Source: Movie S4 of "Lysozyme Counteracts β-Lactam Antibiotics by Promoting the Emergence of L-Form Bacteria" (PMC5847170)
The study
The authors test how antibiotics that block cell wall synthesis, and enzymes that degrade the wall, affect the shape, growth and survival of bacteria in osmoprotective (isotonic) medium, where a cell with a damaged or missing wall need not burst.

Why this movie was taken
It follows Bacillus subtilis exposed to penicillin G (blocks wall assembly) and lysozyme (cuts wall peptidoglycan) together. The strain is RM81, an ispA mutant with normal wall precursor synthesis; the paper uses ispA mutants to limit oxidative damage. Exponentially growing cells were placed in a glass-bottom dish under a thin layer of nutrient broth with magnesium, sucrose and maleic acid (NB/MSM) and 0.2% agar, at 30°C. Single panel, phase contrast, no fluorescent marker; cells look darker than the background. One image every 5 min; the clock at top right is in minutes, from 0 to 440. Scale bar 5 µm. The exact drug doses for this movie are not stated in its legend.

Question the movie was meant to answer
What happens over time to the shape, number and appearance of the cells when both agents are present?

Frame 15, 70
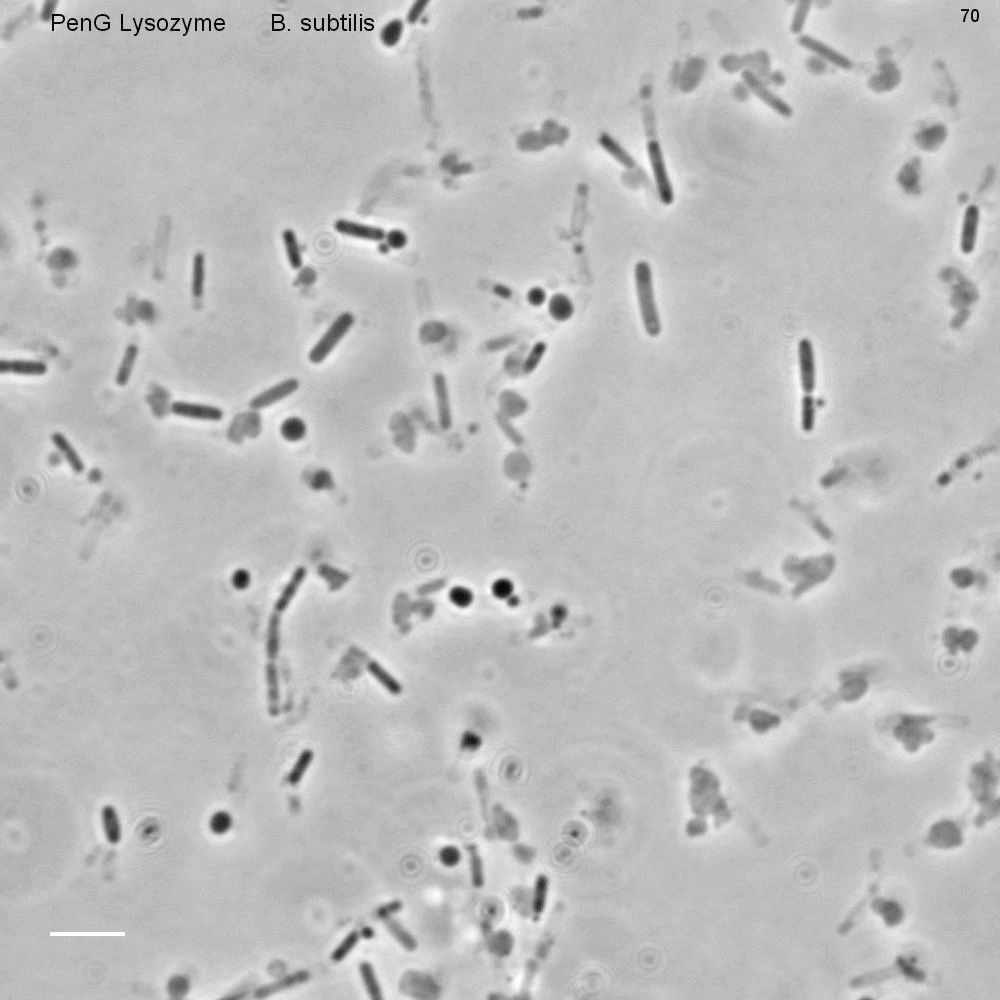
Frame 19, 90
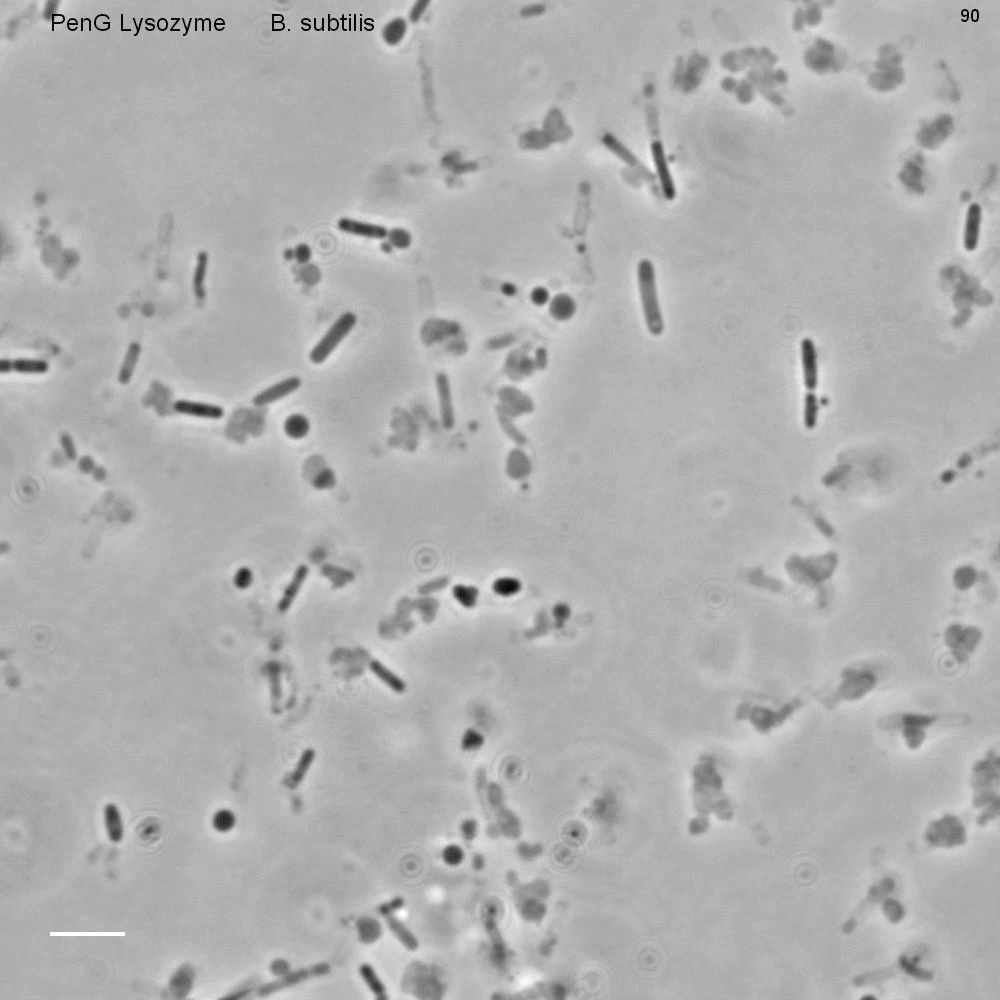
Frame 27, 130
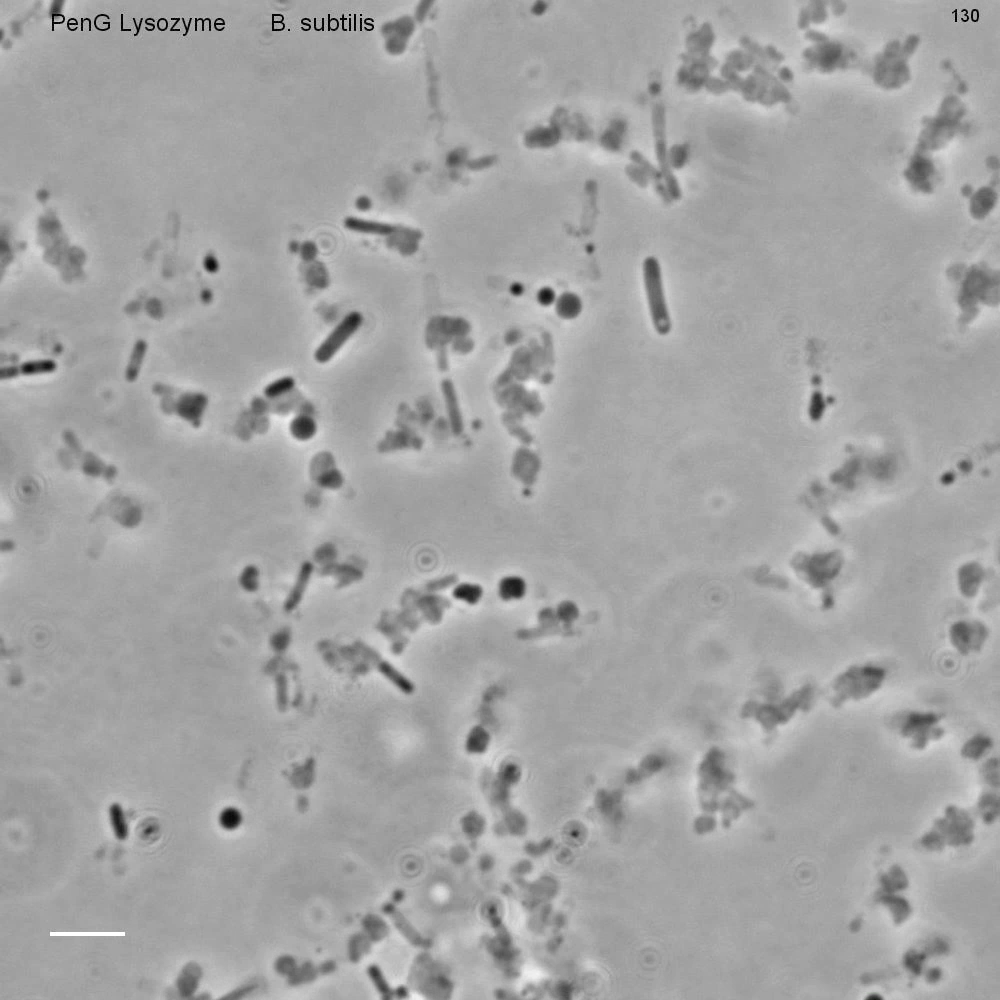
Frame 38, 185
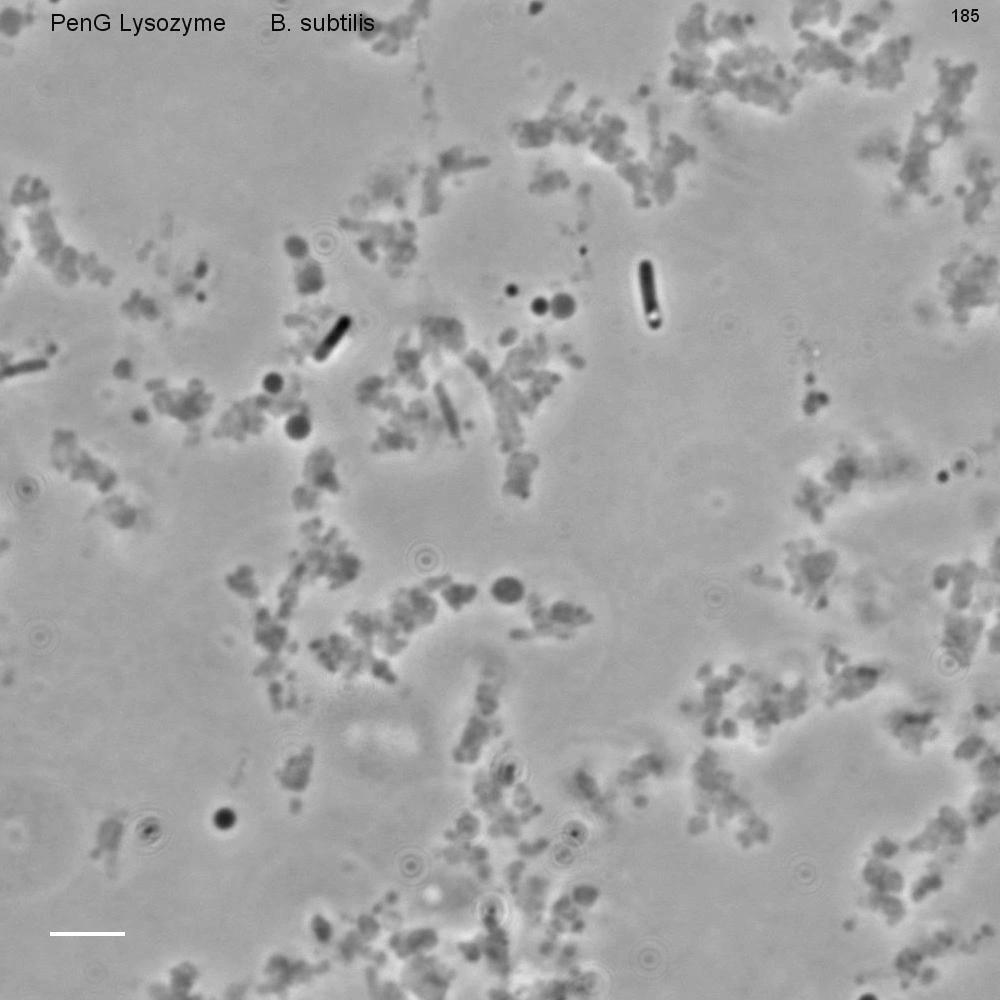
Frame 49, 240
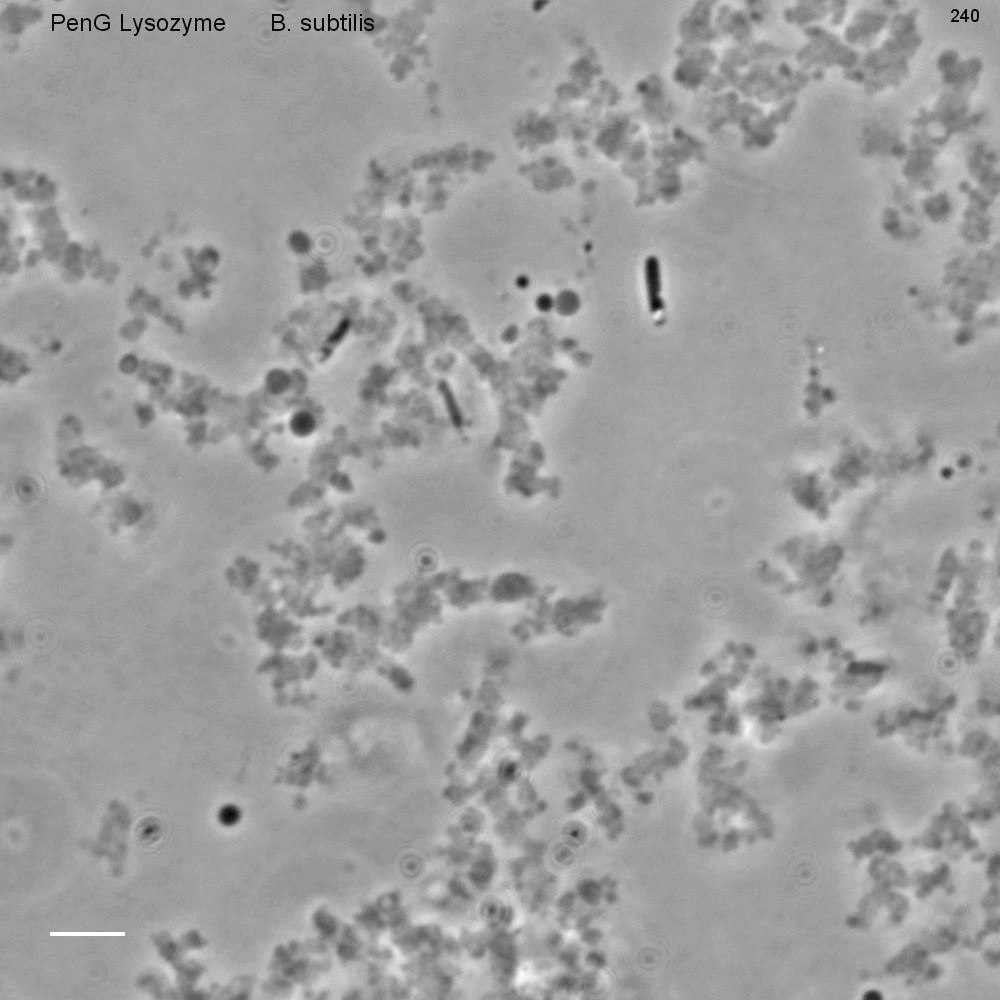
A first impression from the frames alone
A rod that kinks and condenses to dark specks later gives a lobed cluster. A thin rod becomes wavy by clock 85-90, separates by 100, and is one or two small, very dark bodies by about 125. These barely change until about 175, then the site becomes a growing lobed group by 200-240. If the specks are the source, very condensed cells can resume growth after about an hour, so dark and static does not mean dead.

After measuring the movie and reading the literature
Dark, still wall-less bodies sometimes expand late
Under penicillin plus lysozyme a B. subtilis rod rounds into two small dark bodies, and after about an hour a lobed cluster grows there, probably from the larger body but not from the smaller; of 12 such bodies followed in this movie, four others clearly expanded late and seven, including the smaller one here, never did.

What cannot be settled comes first: the movie has no marker of life, DNA or membrane potential, and the cluster at the chosen site begins within one 5-minute step, out of focus. Its parent is inferred, not tracked.

The rods have wall assembly blocked by penicillin while lysozyme cuts the wall. The chosen rod bends at clock 80-90 and splits by 100-105; between 110 and 115 its upper piece leaves the rod shape as a small oval. It looks condensed, but its phase density, relative to a stable sphere, is 0.49 before and after; only the peak rises. Rounding makes a body thicker and so darker. Nor do the specks simply rest: both lose density from about 145, partly through a global contrast step.

At 180 a pale lump appears beside them. The gap to the neighbouring pale cluster stays at background, so the reader's own refuter is not met. Haze precedes the lump, a bridge joins it to the upper body from 190, and that body then swells. Against this, the upper body loses little density at that step, the lower speck fades in parallel, and cells can arrive from other planes, as one rod did elsewhere. I put 70% on the upper body contributing and 5% on the lower speck, which only fades.

Of 12 compact dark bodies in this movie, four clearly expanded late, the upper body here probably did, and seven did not. The four kept constant area for about 30-60 measured minutes, then paled and spread 1.6- to 3-fold into lobed groups. A caution: area times peak stays about flat in two, falls in one and rises in one, so the first expansion may be swelling; multiplication rests on later lobing, seen best in the isolated body C. Dark and still is thus not proof of death in this field, but most such bodies did not resume. Round bodies tended to stay inert, but two uneven ones did too, and three expanders had been nearly round earlier, so shape is not a reliable forecast.

No other movie has this strain and drug pair. Two of five show a loosely similar delay in other species; penicillin alone shows none.

The source paper reports early escape (Figure 2F), S. aureus paling before growth, and survival of aberrant cells. Uneven fate of protoplasts and L-form progeny is known. What is left is the timing and split in fates among 12 bodies: a modest instance of known heterogeneity. A DNA label and potential dye on the inert bodies, in replicate movies, would be the deciding test.

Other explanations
1) A pale L-form crept in from the left cluster (the stated refuter): the gap strip stays at background during 175-205. About 5%.
2) A cell came or grew in from another focal plane and stuck. For: lump defocused, haze first, soft agar, and a rod absent at clock 145 is present near (850,672) at 240. Against: bridge and swelling of UP. About 20-25% for the first lump.
3) Lump grew from the tether vesicle at (182,278): still visible near 180, and its own signal stays 0.06-0.10 until 215, so it did not itself brighten into the lump. About 10-15%; it would be the same parent rod, and is included in the 60% above.
4) Focus or gain caused the fading: partly true (D drops about 15% at 145-150); it does not explain site/D more than doubling.
5) Swelling or flattening without biomass gain: not excluded for the early expansion of C, F1 and F2, where area x peak is about flat or falls. Less able to explain J, the later lobing, or site/D.
6) Neighbouring L-forms overgrew inert bodies. Best excluded for C, which stands alone while it becomes lobed at about 145-185; less so for J, F1 and F2, which lie near other L-forms.

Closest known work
Nearest: PMC5847170 (opened; the source): same movie, escape and L-form growth, paling then growth in S. aureus, survival of aberrant cells. Left as new: only the per-body timing and split in fates (4 clear and 1 probable of 12 expand late) in this one movie.
PMC4510147 (opened by passages): B. subtilis protoplasts followed singly with PenG; 94% of ispA+ (n = 36) and 35% of ispA- (n = 23) lysed. Same uneven fate; microfluidic channels, no compact pause scored in the passages read.
PMC5123018 (opened by passages): Listeria L-forms; only a fraction of progeny seem viable, attributed to uneven share of chromosome and cytoplasm; membrane tubes link cells. Different species, established L-form.
PMC4244569 (opened by passages): L-form proliferation by blebbing and tubulation from excess membrane; no passage on such a pause found with my terms.
PMC10272550 (opened by passages): escape needs autolysis or added lysozyme; no dark resting bodies in the passages read.
PMC10602287 (search opening only, not opened): V. cholerae non-proliferating spheroplasts resume growth; Gram-negative, walled recovery.

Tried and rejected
Unthresholded mass balance at the site: the reference swung from 6 to 55, unusable. Automatic census at clock 120: 19 detections; #16 and #18 are dust rings, #10 a rod end, #0, #6, #8 and #14 early escapes or pale clusters; 12 kept, chosen and scored by eye by one observer. Segmentation of UP, LOW, E3 and G merges with neighbours later. Size as predictor: inert D, E3 and G are as large as expanding C, J and F1. Roundness as predictor: fails on I, E1 and early F2, C and J. Area as proof of growth: weakened, because half-maximum area rises as the peak falls. Not run: fixed-disc integrated density for C, J, F1, F2 against D. My earlier wording of a 50-60 min constant area was too long for J (about 30 min) and F2 (about 40 min) and has been corrected. Searches gave no direct match.

